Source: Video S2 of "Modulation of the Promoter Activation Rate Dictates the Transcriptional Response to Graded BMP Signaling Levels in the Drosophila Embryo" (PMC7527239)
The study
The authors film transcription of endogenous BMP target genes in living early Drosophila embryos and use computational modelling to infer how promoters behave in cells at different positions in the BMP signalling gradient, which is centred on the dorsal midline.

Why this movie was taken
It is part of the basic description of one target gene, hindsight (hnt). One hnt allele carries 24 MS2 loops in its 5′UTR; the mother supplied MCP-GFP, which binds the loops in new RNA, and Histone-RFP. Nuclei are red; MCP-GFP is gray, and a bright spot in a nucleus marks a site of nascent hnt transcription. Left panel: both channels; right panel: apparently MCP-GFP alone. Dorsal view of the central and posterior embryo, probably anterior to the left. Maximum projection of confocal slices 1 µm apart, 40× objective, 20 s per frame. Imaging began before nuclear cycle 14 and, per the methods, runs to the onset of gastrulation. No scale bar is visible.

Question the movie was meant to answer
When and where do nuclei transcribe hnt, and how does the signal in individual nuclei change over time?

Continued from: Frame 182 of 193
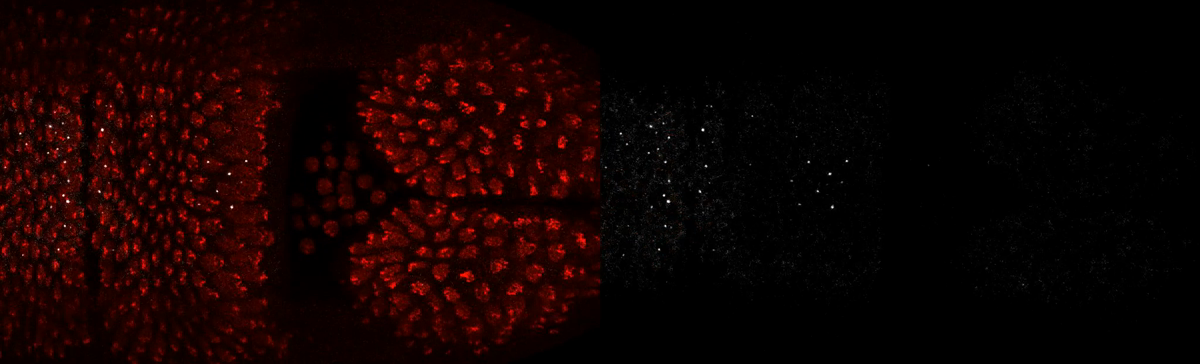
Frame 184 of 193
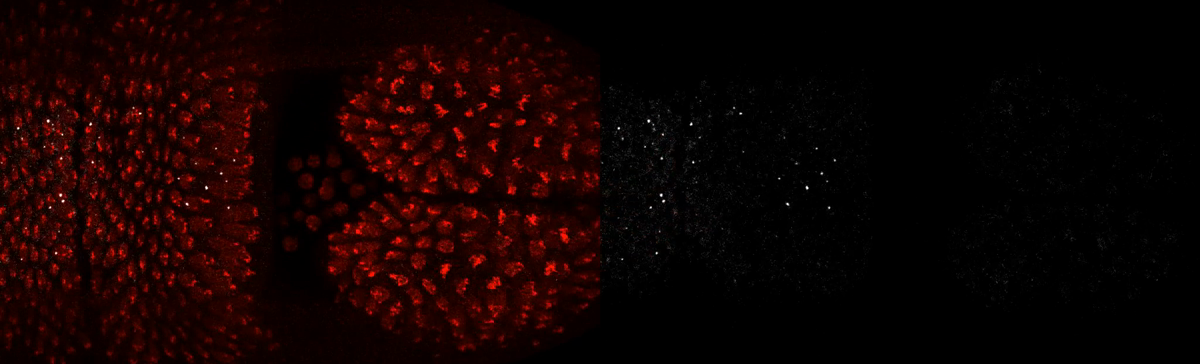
More ectodermal cells are dividing in the first lobe, while the second is still condensing. The sister pair that had already formed stays apart, and beside it another chromosome mass splits into two within these 40 seconds. Plates and ragged prometaphase figures fill much of that lobe behind its front rows. In the other lobe more nuclei now hold compact chromosome masses, but none has split, so the two sides are slightly out of step.

The dorsal tissue is still being squeezed, and its fold now seems to be closing: the groove narrows near the midline as its walls press together, while the rim gains on it from behind. The lobes advance about half as fast again as the rim, and more pole-cell nuclei at the front and flanks fade from Histone-RFP, consistent with the pocket deepening.

Ahead of the rim, about eight hnt loci stay active, but two that were weaker brighten while the rearmost fades. Just behind the groove, the strongest MCP-GFP spot dims and another disappears, whereas loci just ahead mostly hold. Two spots, one newly detectable, lie close together farther from the midline. Neighbouring promoters thus remain out of step, although closing of the fold could hide some loci beside it.

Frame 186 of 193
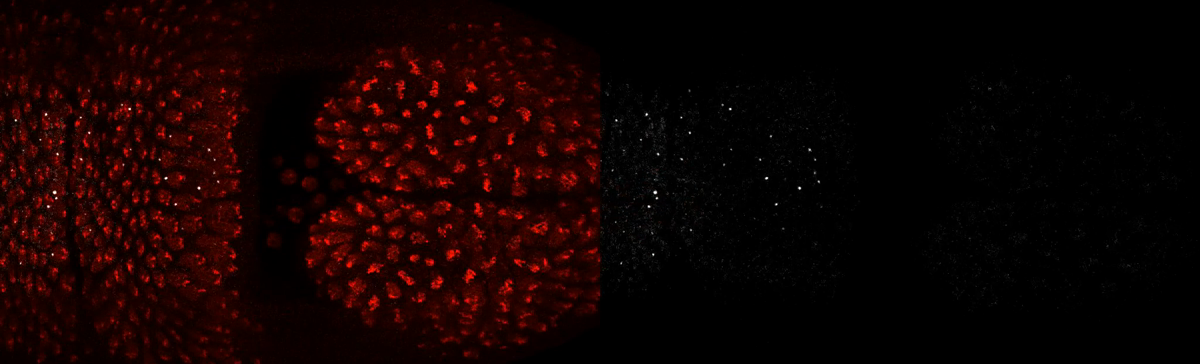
Ectodermal divisions multiply and begin in both lobes. In the first lobe another oval ring resolves into two daughter masses within 20 seconds, and several sister pairs now lie between cells that still hold metaphase plates. In the other lobe a first pair of compact masses separates. Nuclei at the lobe fronts lie lengthwise with their Histone-RFP foci gathered at the end facing the hollow, which fits the known apical clustering of centromeric heterochromatin in cycle 14; they remain in interphase.

The lobes are also overtaking the pole cells, so the germ cells end up deeper between them. Over these 40 seconds the lobes advance somewhat faster than the pole cells and rim, and several pole-cell nuclei at the rear and flank fade, consistent with further sinking into the midgut pocket. The groove moves about two-thirds as far as the rim, so dorsal compression continues.

Ahead of the rim, the rearmost hnt locus drops below detection while weaker neighbours strengthen. Of two adjacent loci ahead of the groove, one brightens as the other dims, at nearly the same BMP position, supporting independent bursting.

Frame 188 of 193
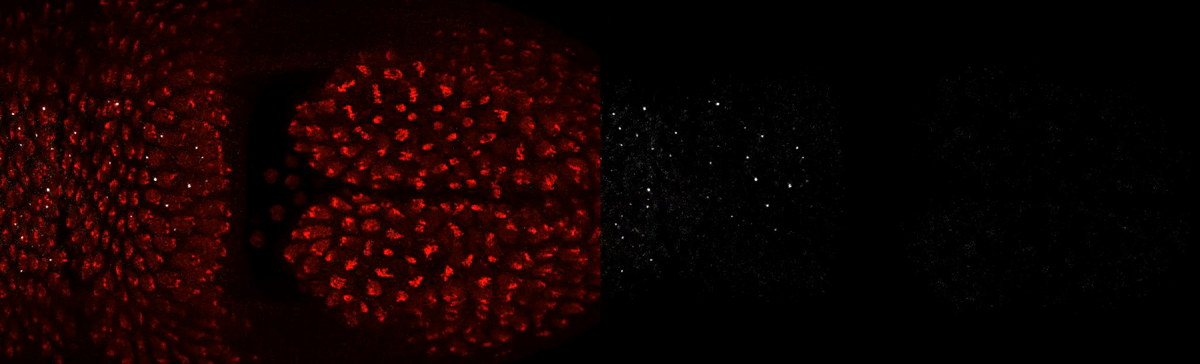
Mitosis is advancing toward the lobe fronts. Near the fronts, at least three nuclei pass from a granular oval to ragged separate threads or a narrow bar, with little diffuse Histone-RFP left around it, as chromosomes condense and gather toward a metaphase plate. Farther back, more sister sets separate: in one cell two parallel bars part within 20 seconds, and daughters of earlier divisions remain as small, compact masses. The foremost neighbours keep interphase nuclei, so the divisions stay local and only loosely timed.

The lobes and pole cells advance nearly twice as far as the rim, with the lobes slightly ahead, so the hollow shrinks and pole cells at the rear and edges fade deeper into the pocket. The groove about keeps pace with the rim, so dorsal shortening has eased.

hnt remains active on the back: the strongest locus ahead of the groove dims, while one behind it and two nearer the rim brighten, still out of step.

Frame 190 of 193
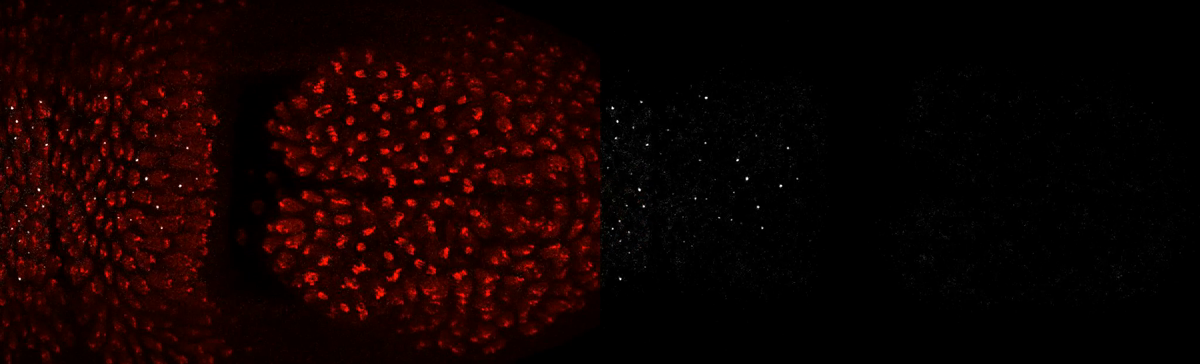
More ectodermal cells divide as mitosis spreads through the lobes. In one cell near a lobe's outer edge, the chromosomes pass from an oval ring to two parallel bars that move farther apart, which is anaphase. In a second, a single metaphase-like bar splits lengthwise into two strands, while a nearby plate stays whole. Each sister separation takes only tens of seconds, and the many small, compact nuclei between these figures are daughters of earlier divisions. The domain is therefore only loosely synchronised: plates, separating sisters and finished pairs lie side by side.

The lobes advance faster than the rim, and most remaining pole-cell nuclei fade into the deepening midgut pocket, leaving only a few dim ones.

The lobes show no lasting MCP-GFP spots, so hnt remains undetected there. Ahead of the rim, two weak loci brighten while another drops out and the strongest mostly persist. Dorsal promoters therefore continue firing out of step during gastrulation.

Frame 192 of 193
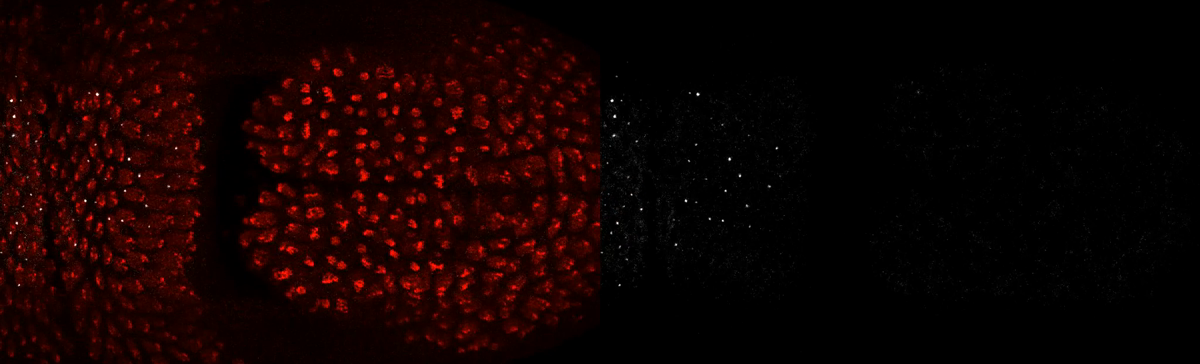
Ectodermal mitosis is spreading, and the divisions overlap without being synchronous. In one cell whose chromosomes had formed an oval ring, two compact daughter masses have now moved well apart. On the opposite lobe, a ragged chromosome figure splits into a pair within 20 seconds and its halves keep separating, while a nearby figure begins to look paired. A broad metaphase-like plate stays whole throughout, so neighbouring cells have reached different stages, and elongated interphase nuclei at the lobe fronts have not joined in.

Germband extension carries the lobes forward about half as fast again as the rim, and the last dim pole-cell nuclei almost vanish into the midgut pocket.

Dorsally, hnt firing keeps changing hands. Just behind the groove, one weak locus brightens strongly and another appears, while loci nearer the rim dim and the brightest pair largely holds. Ahead of the groove, a strong spot drops out, though folding could hide it. Midline promoters thus still fire independently during gastrulation, whereas dividing lobe cells show no lasting spots.

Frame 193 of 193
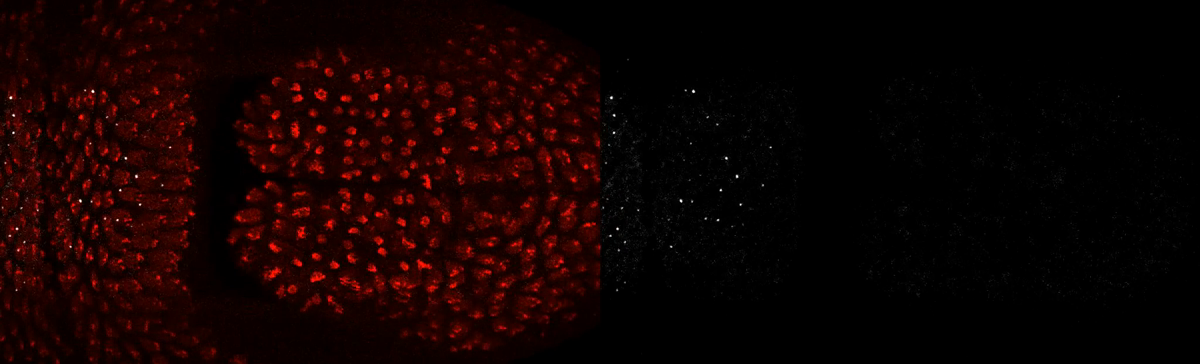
Ectodermal divisions continue to start one cell at a time across the lobes. Over these last 20 seconds, the recently split sister pair in one lobe moves farther apart, while a compact chromosome figure nearby opens into parallel strands and one beside the cleft splits into a pair, both probably entering anaphase. A neighbouring oval ring flattens, perhaps as its chromosomes align or start to part. Two metaphase-like plates, one in each lobe, remain whole, and the lobe-front nuclei stay in interphase. Germband extension carries the lobes forward faster than the rim, so the hollow over the midgut pocket keeps narrowing.

hnt remains restricted to dorsal tissue. Most loci between groove and rim hold, but one weak spot becomes detectable and the locus nearest the rim on one flank dims; a spot beside the groove drops out, possibly hidden by folding. About 32 dorsal loci are firing, nearly as many as at the strip's earlier peak, but they lie over a band about three times as wide. Following the tissue back shows that the compressed back has spread sideways and carried these nuclei apart, so the wider band need not mean that lateral nuclei have switched hnt on. The midline response thus outlasts its earlier lull, as bursts within individual nuclei.

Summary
A BMP gradient peaking at the dorsal midline activates hnt, and MCP-GFP reports each locus's nascent RNA. The movie starts as nuclei leave the last synchronous division: they swelled by about 30% in the first minutes of cycle 14, then slowly compacted their heterochromatin, while hnt was undetectable.

Posterior nuclei began firing at about 20 min; nearly 60 were active by 32 min and about 80 by 37 min. The central midline formed a mosaic strip about four nuclei wide, with nearly 30 loci by 40 min and about 35 at 41 min. It was nearly quiet by 48 min, while about 45 posterior loci persisted.

By 54 min gastrulation was under way: germband extension swept pole cells and midgut primordium forward, a dorsal fold formed, and posterior spots declined. Midline firing then recovered to about 32 loci, spread over a wider band as compressed dorsal tissue stretched sideways. Ectodermal cells began condensing chromosomes at about 59 min and first separated them at about 60 min, in local, loosely timed patches without lasting hnt spots. Dorsal spots remained when the movie ended at 64 min.

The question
The movie answers this partly. It clearly shows where and when hnt becomes detectable: a broad posterior patch first (frames 61–97), then a separate midline strip (frames 89–125). The strip's position and timing fit the known refinement of BMP signal to a narrow midline peak (PMC11381920), but no BMP signal was imaged and the patch probably needs another input.

Individual nuclei start at different times, and their loci brighten, dim and sometimes reappear (frames 73, 121 and 174–193), consistent with bursting. Without single-nucleus traces, burst frequency, duration and size cannot be measured. After frame 163, folding and tilt make spot loss ambiguous, and late loci can be followed back as tissue but not as individual nuclei.

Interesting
1. Midline firing lulls around frames 141–157 and then recovers. BMP input or promoter competence may dip, or loci may briefly leave the imaged depth. Tissue motion traces the later loci back to the original narrow midline band, so I am fairly sure that the same territory resumes, less so that the same nuclei do. Light-sheet tracking of hnt-MS2 with a live Mad or Medea reporter would test this.

2. Mostly silent midline separates the strip from the posterior patch (frame 121). This suggests separate enhancers or anterior–posterior modulation of the BMP response. Traced back, most loci between groove and rim in the last frame came from this quiet stretch, not from the patch, so it seems to respond late rather than never. Imaging hnt-MS2 in torso or BMP-pathway mutants, and deleting candidate enhancers, would test the cause.

3. MCP-GFP spots move with the front of the pole-cell group (frames 163–174), and two of them had been lit since about frame 145. Their nuclei stay visible after the surrounding midgut nuclei sink, which favours pole cells, but they are smaller and dimmer than their neighbours, and Pgc is reported to suppress early pole-cell transcription (PMC2423479). I cannot tell which they are. Unprojected stacks with a germ-cell marker, plus hnt intron FISH with Vasa staining, would settle this.

